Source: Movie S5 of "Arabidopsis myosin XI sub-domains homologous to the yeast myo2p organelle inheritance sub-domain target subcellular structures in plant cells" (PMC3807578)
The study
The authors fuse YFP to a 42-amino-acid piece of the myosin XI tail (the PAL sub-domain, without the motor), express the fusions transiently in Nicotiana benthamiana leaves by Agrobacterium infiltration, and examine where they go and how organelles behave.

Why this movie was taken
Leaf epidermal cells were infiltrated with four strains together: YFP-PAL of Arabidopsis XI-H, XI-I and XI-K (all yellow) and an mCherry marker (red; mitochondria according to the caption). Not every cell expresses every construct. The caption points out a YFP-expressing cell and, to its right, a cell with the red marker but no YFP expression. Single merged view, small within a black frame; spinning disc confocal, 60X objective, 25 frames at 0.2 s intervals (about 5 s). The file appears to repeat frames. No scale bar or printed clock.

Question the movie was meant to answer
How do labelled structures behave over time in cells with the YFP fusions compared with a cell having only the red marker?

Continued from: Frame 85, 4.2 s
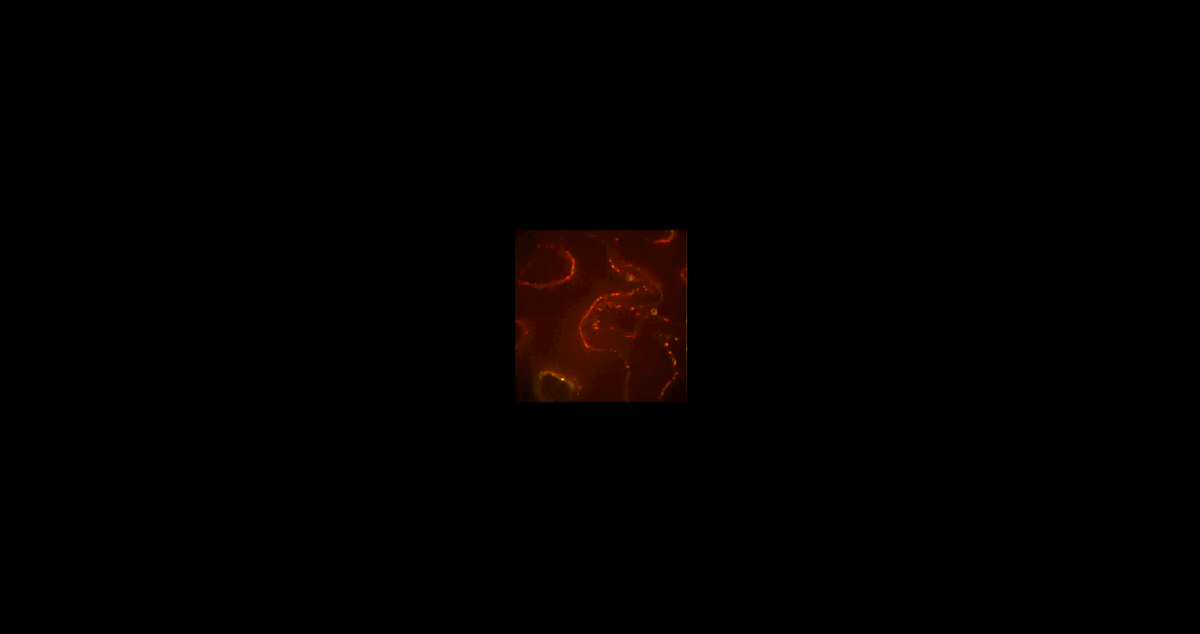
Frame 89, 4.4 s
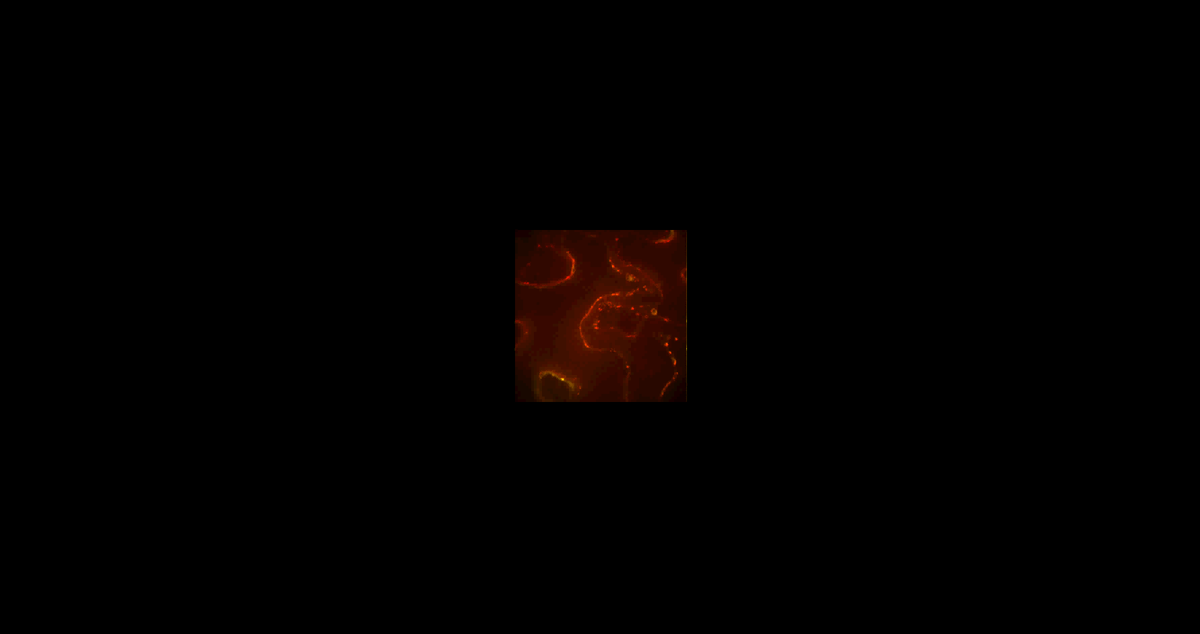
The organelles stay parked for another 0.2 s in both the lower-left YFP-positive cell and the central, mostly mCherry-only cell. The inner trio, the small ring, the short rod and the lone body on the lower cortex keep their places, and the bright YFP spot stays raised. The exception is slight: one of the paired bodies on the central cell's upper cortex drops in peak brightness and leans a little toward its partner. This could be a small nudge of a tethered organelle or a slight change of focus; either way it is no myosin-like run, so the effect of the PAL fragments remains untested.

The larger hollow body toward the right of the central cell keeps its mixed signal, although the central cell's cortex shows no comparable YFP band. Simple bleed-through of mCherry is an unlikely explanation, because this body has about twice as much YFP-channel signal for its mCherry as the organelles around it. Autofluorescence of a plastid, low YFP-PAL expression, or a body belonging to an adjoining cell remain possible, so this signal is weak evidence for PAL binding.

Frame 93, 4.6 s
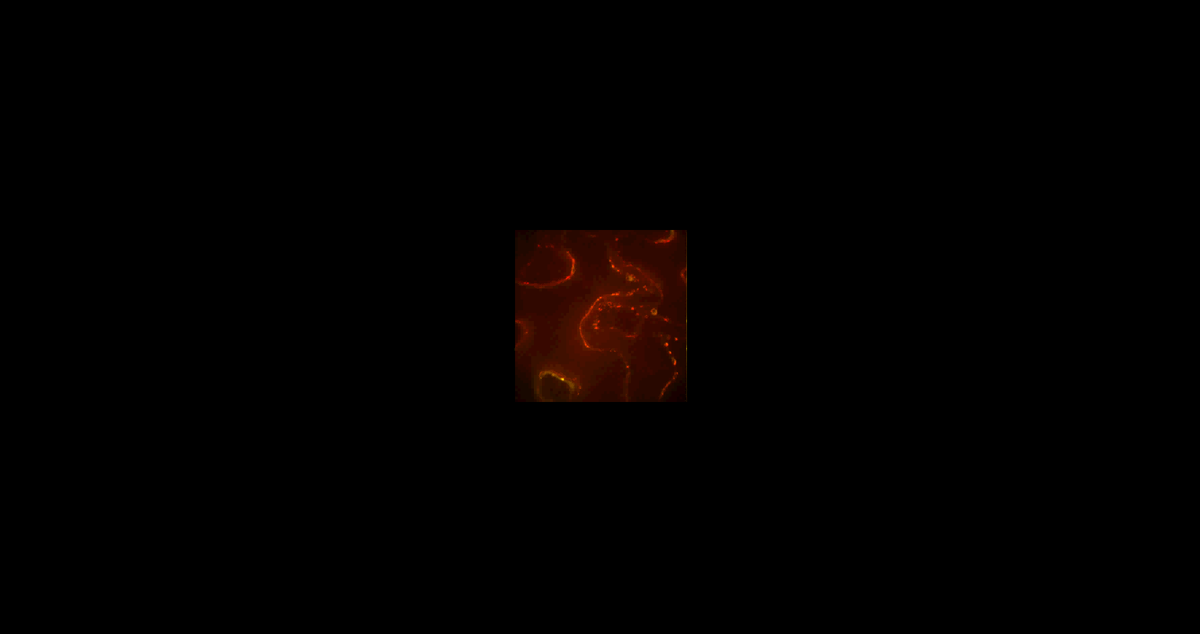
The organelles stay parked for another 0.2 s in both the YFP-positive lower-left cell and the central, mostly mCherry-only cell. The inner trio, the short rod, the cortical beads, the small ring and the bright YFP spot have not travelled. One of the paired bodies on the upper cortex keeps its slightly dimmer, leaning appearance, so that change was more than a one-frame flicker. Motor-driven transport remains unseen in either cell, and the PAL fragments' effect on it is untested.

Where the fusions sit is more informative. In the lower-left cell, YFP forms a fairly smooth cortical band with one bright spot and a weaker one beside it, which suggests cytosolic or membrane-associated fusion protein plus a few labelled bodies. Small mCherry bodies beyond the band's end carry little YFP, but they lie at or outside that cell's edge and could belong to a non-expressing neighbour, so they do not show that PAL avoids these organelles. Because XI-H, XI-I and XI-K fusions share one fluorophore, neither band nor spots can be assigned to a particular myosin.

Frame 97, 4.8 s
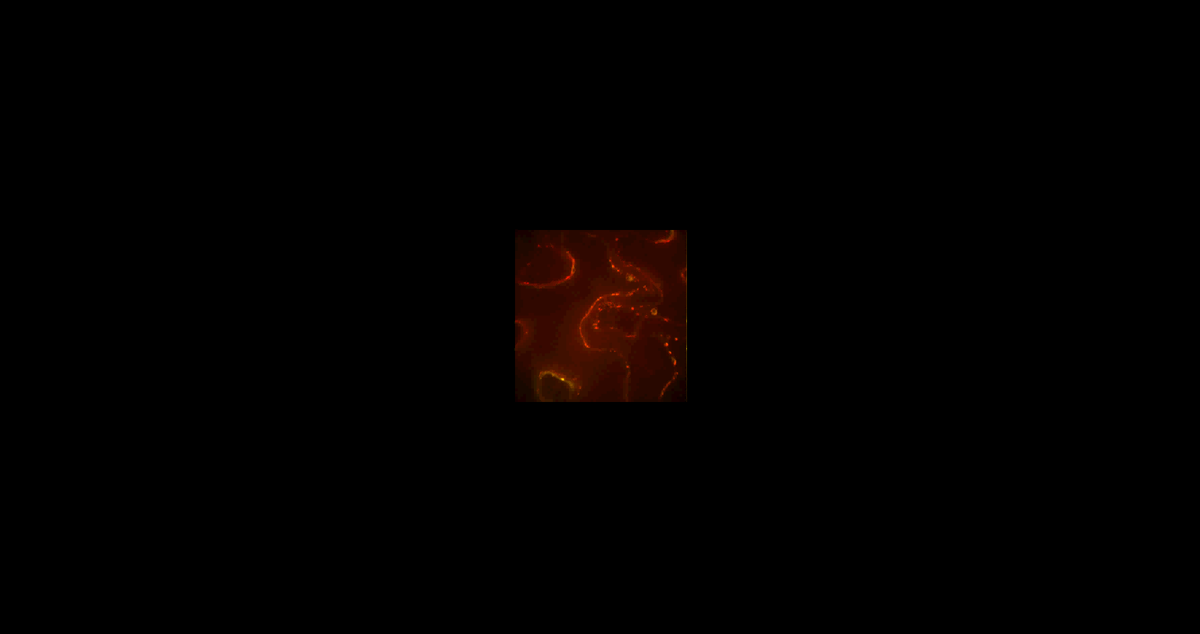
The organelles finish the recording essentially where they started, with no directed run in either the YFP-positive lower-left cell or the central, mostly mCherry-only cell. The inner trio, the small ring and the short rod all hold station to within about a tenth of a body width. The paired body on the upper cortex stays slightly dimmed beside its partner, and the bright YFP spot ends about a fifth to a quarter brighter than it began, without leaving its place on the band.

These small local changes happen while the rest of the field stays put, so the cells were followed over real time, and organelles in both were tethered, paused or barely streaming for about 5 s. At the 0.6–1.5 micrometres per second reported as mean speeds for Golgi and mitochondria in this species (PMC4591342), they would have gone several body widths. Without a moving control, the movie cannot show that PAL fragments displace native myosin XI from cargo.

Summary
Leaf epidermal cells confine their cytoplasm to a thin layer around a large vacuole. In such cells, myosin XI motors are known to haul organelles along actin and drive streaming. PAL fragments lack the motor, so they could compete with native myosins for cargo or partners.

From 0.0 to 4.8 s, no mCherry organelle made a directed run. In the central, mostly mCherry-only cell, the cortical beads, inner trio, small ring and short rod stayed within about a tenth of a body width of their places, and the YFP band in the lower-left cell was equally fixed. Two local changes stand out. The bright YFP spot on that band dimmed by about a fifth by 0.4 s, recovered, then rose from about 1.9 s to stay roughly a fifth above its start from 2.3 s onward, while the band did not. One of the paired bodies on the central cell's upper cortex dimmed and leaned slightly toward its partner from 4.4 s. Each exposure is held for four or five file frames, but these localised changes show that successive exposures differ, so the stillness is probably real: organelles were tethered, paused or barely streaming.

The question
The movie does not answer it. Organelles stay in place in both the lower-left cell, which probably expresses the YFP fusions, and the central cell, which has little or no cortical YFP; comparing 0.0 with 4.8 s shows this best. A PAL effect would need movement in the control and less of it in the YFP cell, and no such difference appears. In a companion two-colour recording from the same study (Movie9.AVI), mCherry bodies do move within about 5 s, including in a cell with strong YFP signal, so neither the imaging nor YFP signal in a cell always goes with stillness. In other work, overexpressing a myosin XI-K globular tail slowed Golgi and mitochondria in N. benthamiana (PMC4591342), whereas other motorless YFP-tail fusions left organelles motile (PMC1802837). Here 5 s is short and the cell assignments are inferred. Stills also cannot settle whether the mCherry bodies are mitochondria or Golgi stacks, although the content of the later companion files matches their file numbers rather than their attached captions, which makes the Golgi version (S6) more likely. Longer series of single-construct and marker-only cells would be needed.

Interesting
The bright YFP spot is the strongest change in the field, and it lies in the YFP-positive cell. It may be a labelled body moving slightly into focus or joined by another; rapid gain of fusion protein is less likely. The brightening is clear, its cause uncertain. Faster z-stacks with single fusions would test this.

A hollow body at the right of the central cell and a second round body above it carry both signals at every time shown, with about twice as much YFP-channel signal relative to mCherry as the organelles nearby. They could be plastids or vesicles with PAL around them, or autofluorescent; bleed-through of mCherry alone would not give this excess. Confidence in their identity is low. Plastid and endosome markers, with single-construct and uninfiltrated controls, would test this.

In the lower-left cell, mCherry lies along the outer flank of part of the YFP band rather than fully overlapping it. It may belong to a neighbour's cytoplasm across the wall, or to a separate layer of organelles; channel misalignment could also offset it. Confidence is low to moderate. A wall stain, z-stacks and bead alignment would separate these.

The central cell's left cortex carries nearly continuous mCherry, while its other organelles are scattered. Organelles may gather there, or the section may simply graze more cytoplasm. The pattern is clear, its cause uncertain. Z-stacks with cytosolic and actin markers, before and after actin disruption, would help.

